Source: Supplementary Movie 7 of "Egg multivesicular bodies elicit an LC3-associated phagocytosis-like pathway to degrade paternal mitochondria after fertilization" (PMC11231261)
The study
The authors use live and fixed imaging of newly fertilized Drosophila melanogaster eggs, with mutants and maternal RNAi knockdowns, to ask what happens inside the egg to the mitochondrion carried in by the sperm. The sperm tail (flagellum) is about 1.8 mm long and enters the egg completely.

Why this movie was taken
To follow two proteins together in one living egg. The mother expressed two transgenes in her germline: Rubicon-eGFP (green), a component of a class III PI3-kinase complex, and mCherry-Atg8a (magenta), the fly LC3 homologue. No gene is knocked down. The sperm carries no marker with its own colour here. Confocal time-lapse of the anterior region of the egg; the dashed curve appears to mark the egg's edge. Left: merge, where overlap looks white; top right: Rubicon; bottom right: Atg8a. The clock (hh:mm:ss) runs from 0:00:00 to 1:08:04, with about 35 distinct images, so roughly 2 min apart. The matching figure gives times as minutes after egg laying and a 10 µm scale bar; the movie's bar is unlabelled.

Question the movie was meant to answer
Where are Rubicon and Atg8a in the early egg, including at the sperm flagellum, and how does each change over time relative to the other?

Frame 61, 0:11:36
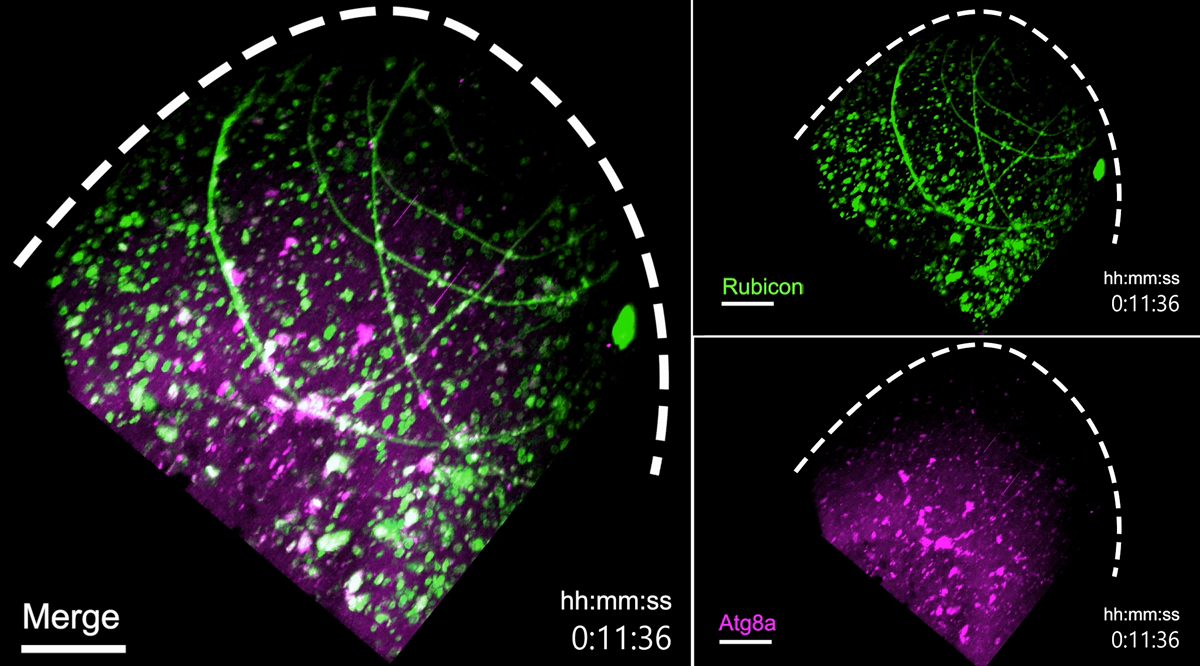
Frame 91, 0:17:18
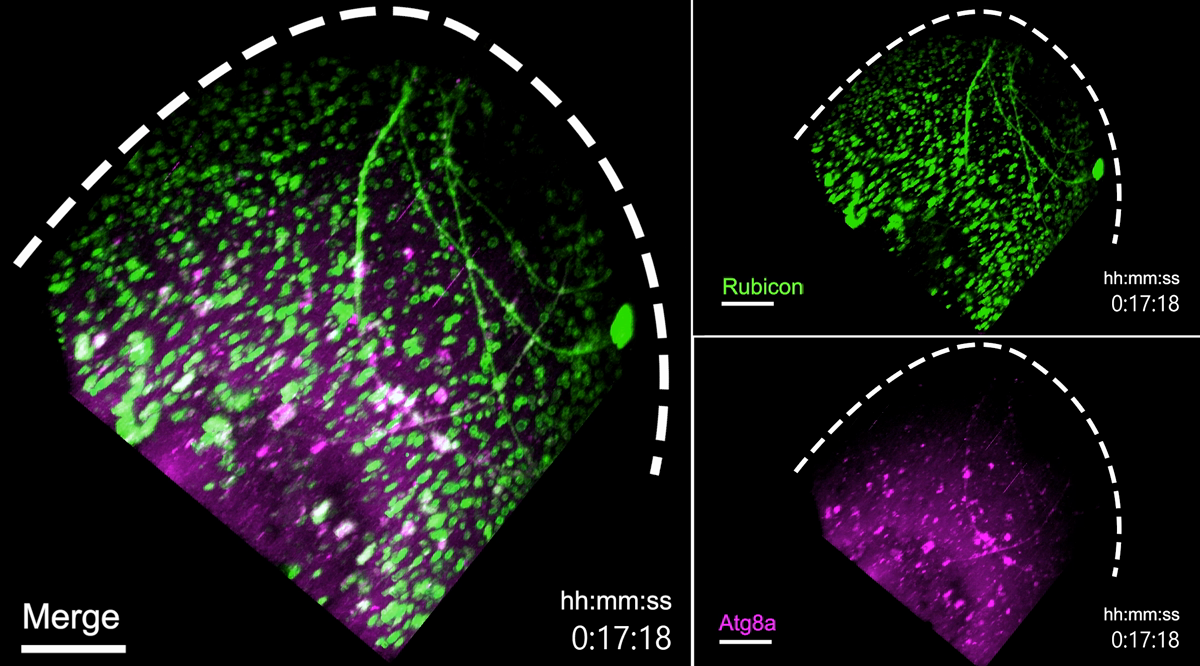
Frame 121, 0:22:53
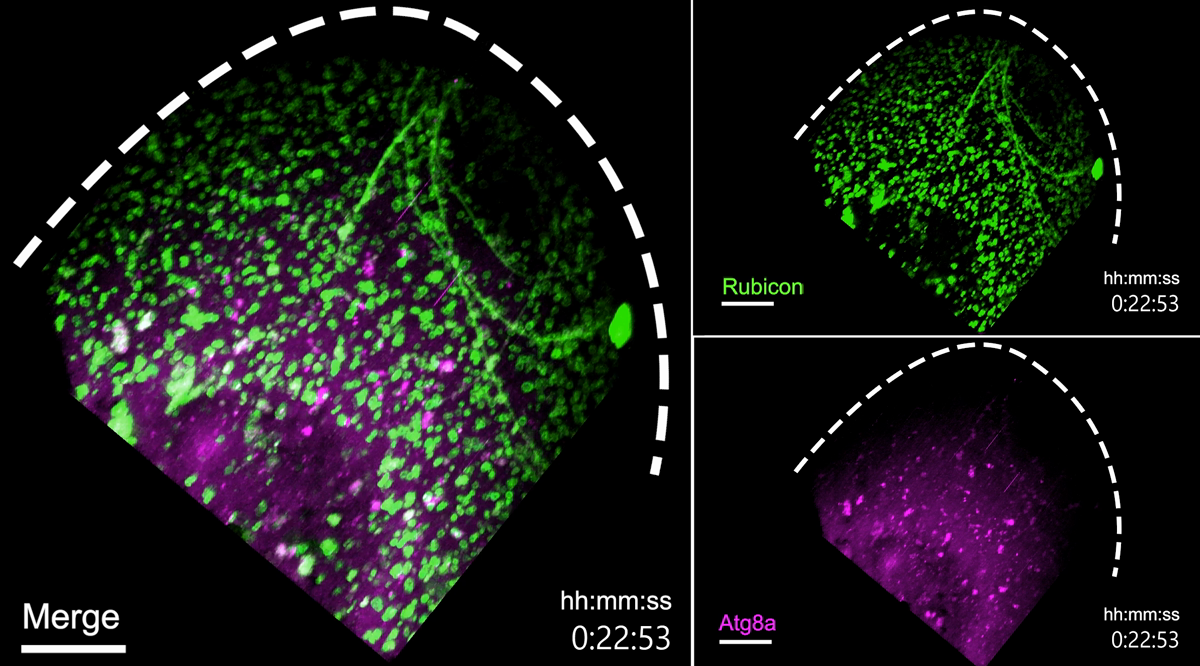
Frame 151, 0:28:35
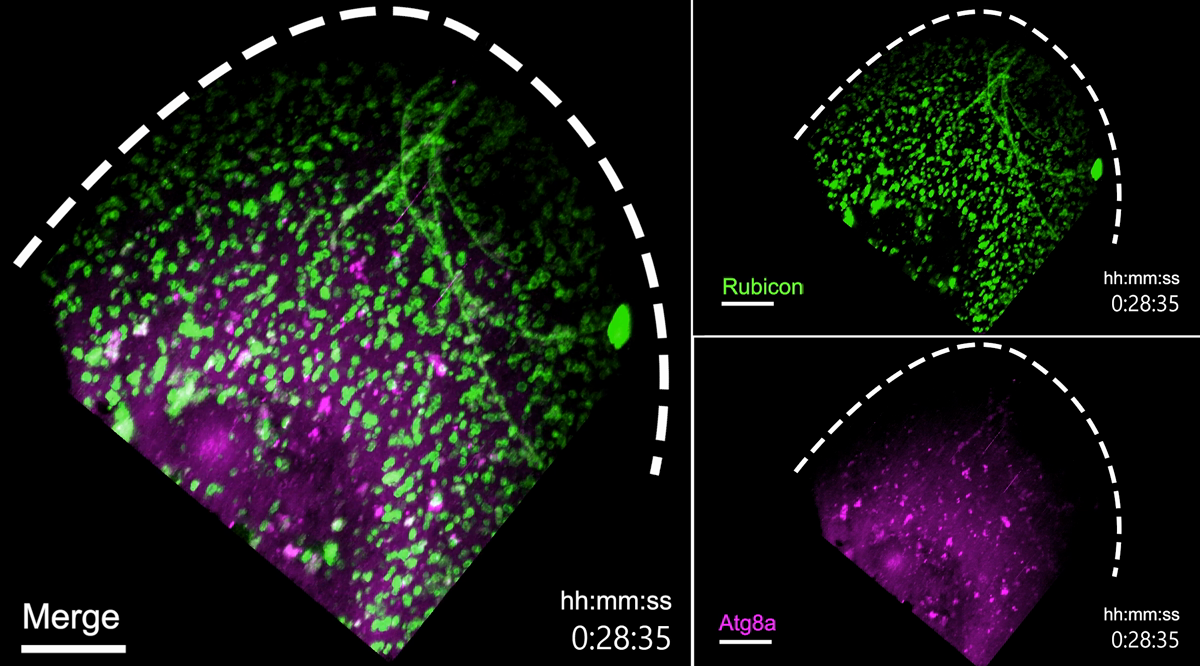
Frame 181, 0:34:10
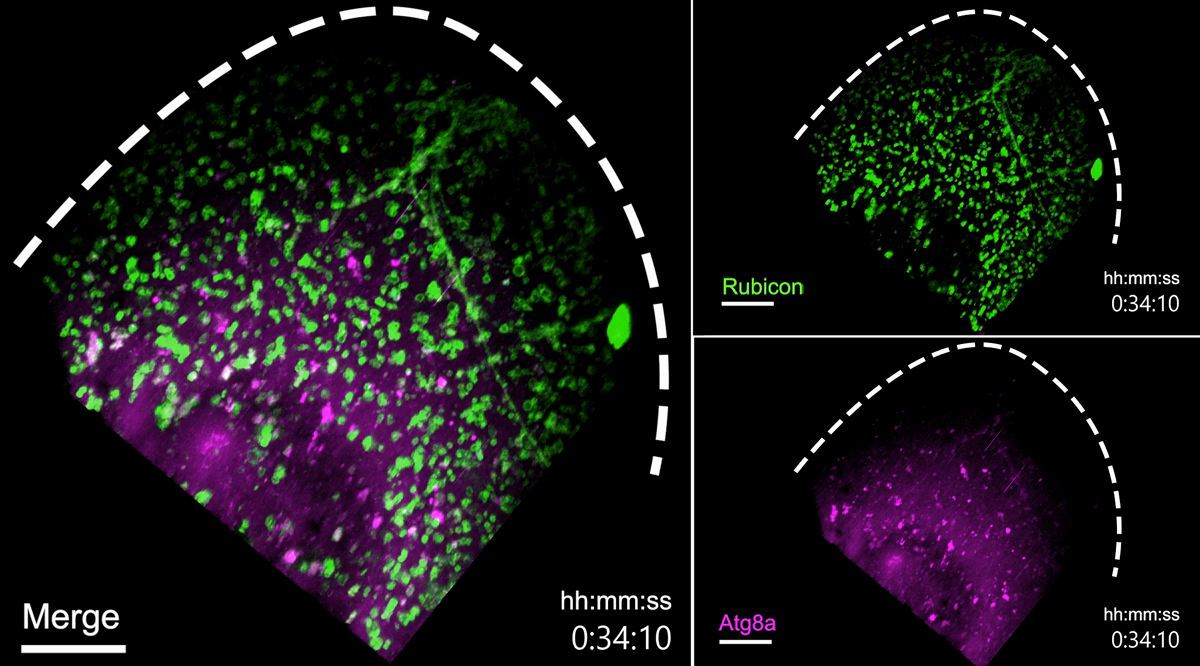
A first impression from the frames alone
Atg8a joins the Rubicon coat on some stretches of the flagellum and not on others. Seen: Rubicon lines essentially all traceable strands from the first image. Thin Atg8a lines appear on one oblique strand by 0:11:36 and on the large loop by 0:17:18 (clearest at 0:28:35), while neighbouring strands of similar Rubicon have little. Atg8a on these stretches also exceeds that on free vesicles of equal Rubicon, so channel spillover does not explain it. Inference: a Rubicon coat is not sufficient by itself. A second, local condition may be needed, such as PI3P level, membrane damage, V-ATPase/Atg16 recruitment, membrane closure, or position along the 1.8 mm tail. Conversion could also begin at discrete sites and spread. LC3-associated pathways are known to place Atg8 downstream of Rubicon-containing PI3-kinase complexes, but such segmental selectivity along one continuous object is not explained by the background.

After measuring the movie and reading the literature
Sperm-tail stretches gain Atg8a at different times
In one fertilized fly egg the protein Atg8a appears on one or two Rubicon-coated stretches of the sperm tail before their neighbours; the source paper already describes the tail as being digested asynchronously, stretch by stretch.

Missing tests first. No full-depth trace from head to tip, no sperm label and no second egg carrying both proteins were available, so neither the cause nor how general this is can be tested.

When a fly sperm enters the egg, its tail is wrapped in vesicles carrying Rubicon, and Atg8a joins later. The first reader saw Atg8a on some Rubicon-coated stretches and not others, and proposed a local second condition.

The unevenness is there, in one egg. With strands traced on the Rubicon channel alone, 1 of 5 stands out at each of three times. At 0:17:18 the oblique strand has more Atg8a than its Rubicon and local background predict in 11 of 12 blocks, and about 39 units against 8-10 on two neighbours at matched values. At 0:28:35 an upper strand, probably the large loop, is above prediction in 6 of 7. At 0:11:36 the case is weaker: 9 of 11 blocks are above, but only 6 of 11 exceed the neighbours' upper quartile, the upper arc is also raised, and the bootstrap intervals of the oblique and vertical strands overlap. Displayed spillover is excluded by a green-only spot.

Against the first reader, the large loop at 0:17:18 shows no excess. Two fixed straight streaks are scan artefacts, one overlapping the oblique strand early on. Distinct images are 5.6 minutes apart.

The simplest explanation is timing. The oblique strand had the same ratio as others at 0:00 (0.11), then 0.33, 0.30 and 0.50; the loop follows about ten minutes later, if its identity is right. Movie 8, by eye, also shows mixed stages in one normal egg. Against pure timing, the remaining neighbours show no Atg8a phase by 0:28:35 (ratios 0.05-0.18). A lasting local difference therefore stays open, but nothing here tests one.

The paper already has the main point. Fig 6a shows Atg8a-negative, positive and finished segments in one egg; Fig 6h-k uses this junction to show Rubicon first and Atg8a 6-12 minutes later; Fig 7a shows Atg8a on part of one tail; and Fig 8d draws Rubicon, PtdIns(3)P and Atg8 stretches side by side on one tail. That Rubicon is not sufficient at a given moment follows from that lag.

What is left is a number: Atg8a differs severalfold at equal Rubicon on neighbouring strands of one egg. It is ordinary once asynchrony is known, and I score it low.

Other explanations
1. A lasting local second condition (PI3P, membrane damage, V-ATPase, position), about 14%. For: about fourfold Atg8a difference at matched Rubicon at 0:17:18; most neighbours never show an Atg8a phase in this movie; the paper's Fig 5g scores flagellar PtdIns(3)P in only about half of control eggs. Against: the same stretch had no excess at 0:00. No probe for any of these is present. The paper finds no or minor effect of Atg5, Atg12 or Atg16 knockdown on mitochondrial loss, so an Atg16 step has no support there; Atg8a itself was not scored in that assay.
2. Depth, projection or display clipping as the whole explanation, about 6%. For: background falls steeply towards the edge, display values are clipped, and there is no stack to correct it; at 0:11:36 the separation is modest. Against: the excess survives six matching windows.
3. Spillover: excluded in the display. Scan streaks: real, and contaminating at 0:00-0:05:43, but excluded from the measurements and unable to make a curved line.
4. The line is not the sperm: unlikely, as it is continuous with strands seen from the first image, but the sperm has no label here.

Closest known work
PMC11231261 (source; opened): nearest. Same movie, same lag, same segment-by-segment stages, and a model with separate Rubicon and Atg8 stretches. Left as new: only the number, that Atg8a differs at equal Rubicon in one egg.
PMC10227080 (opened, passages): fly glia, Rubicon and Atg16-dependent Atg8a conjugation on phagosomes with axon debris; no selectivity along one object in the passages read.
PMC9604538 (opened, passages): review placing ROS, raised pH and V-ATPase-ATG16L1 between Rubicon and LC3, so Rubicon alone is not sufficient in the general scheme.
PMC10874384 and PMC6688089 (not opened, search abstracts only): local initiation of paternal mitochondrial autophagy in worms; Rubicon-dependent Lc3 on Salmonella phagosomes.
The authors' earlier study (their ref. 42) was not found and not read.

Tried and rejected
A first trace on both colours placed lines partly on Atg8a; repeated on green only. A first oblique value at 0:00 (27 units) included the straight streak and bright bend; without them 9.8. Correlation along single strands was driven by attached vesicles and dropped. One script failed on a missing module. My first report left out the lower arc at 0:11:36 and the right arc at 0:17:18; added in a check, where the lower arc narrows the 0:11:36 difference. My first report also called the 0:28:35 excess modest and unmatched; matching now supports it.

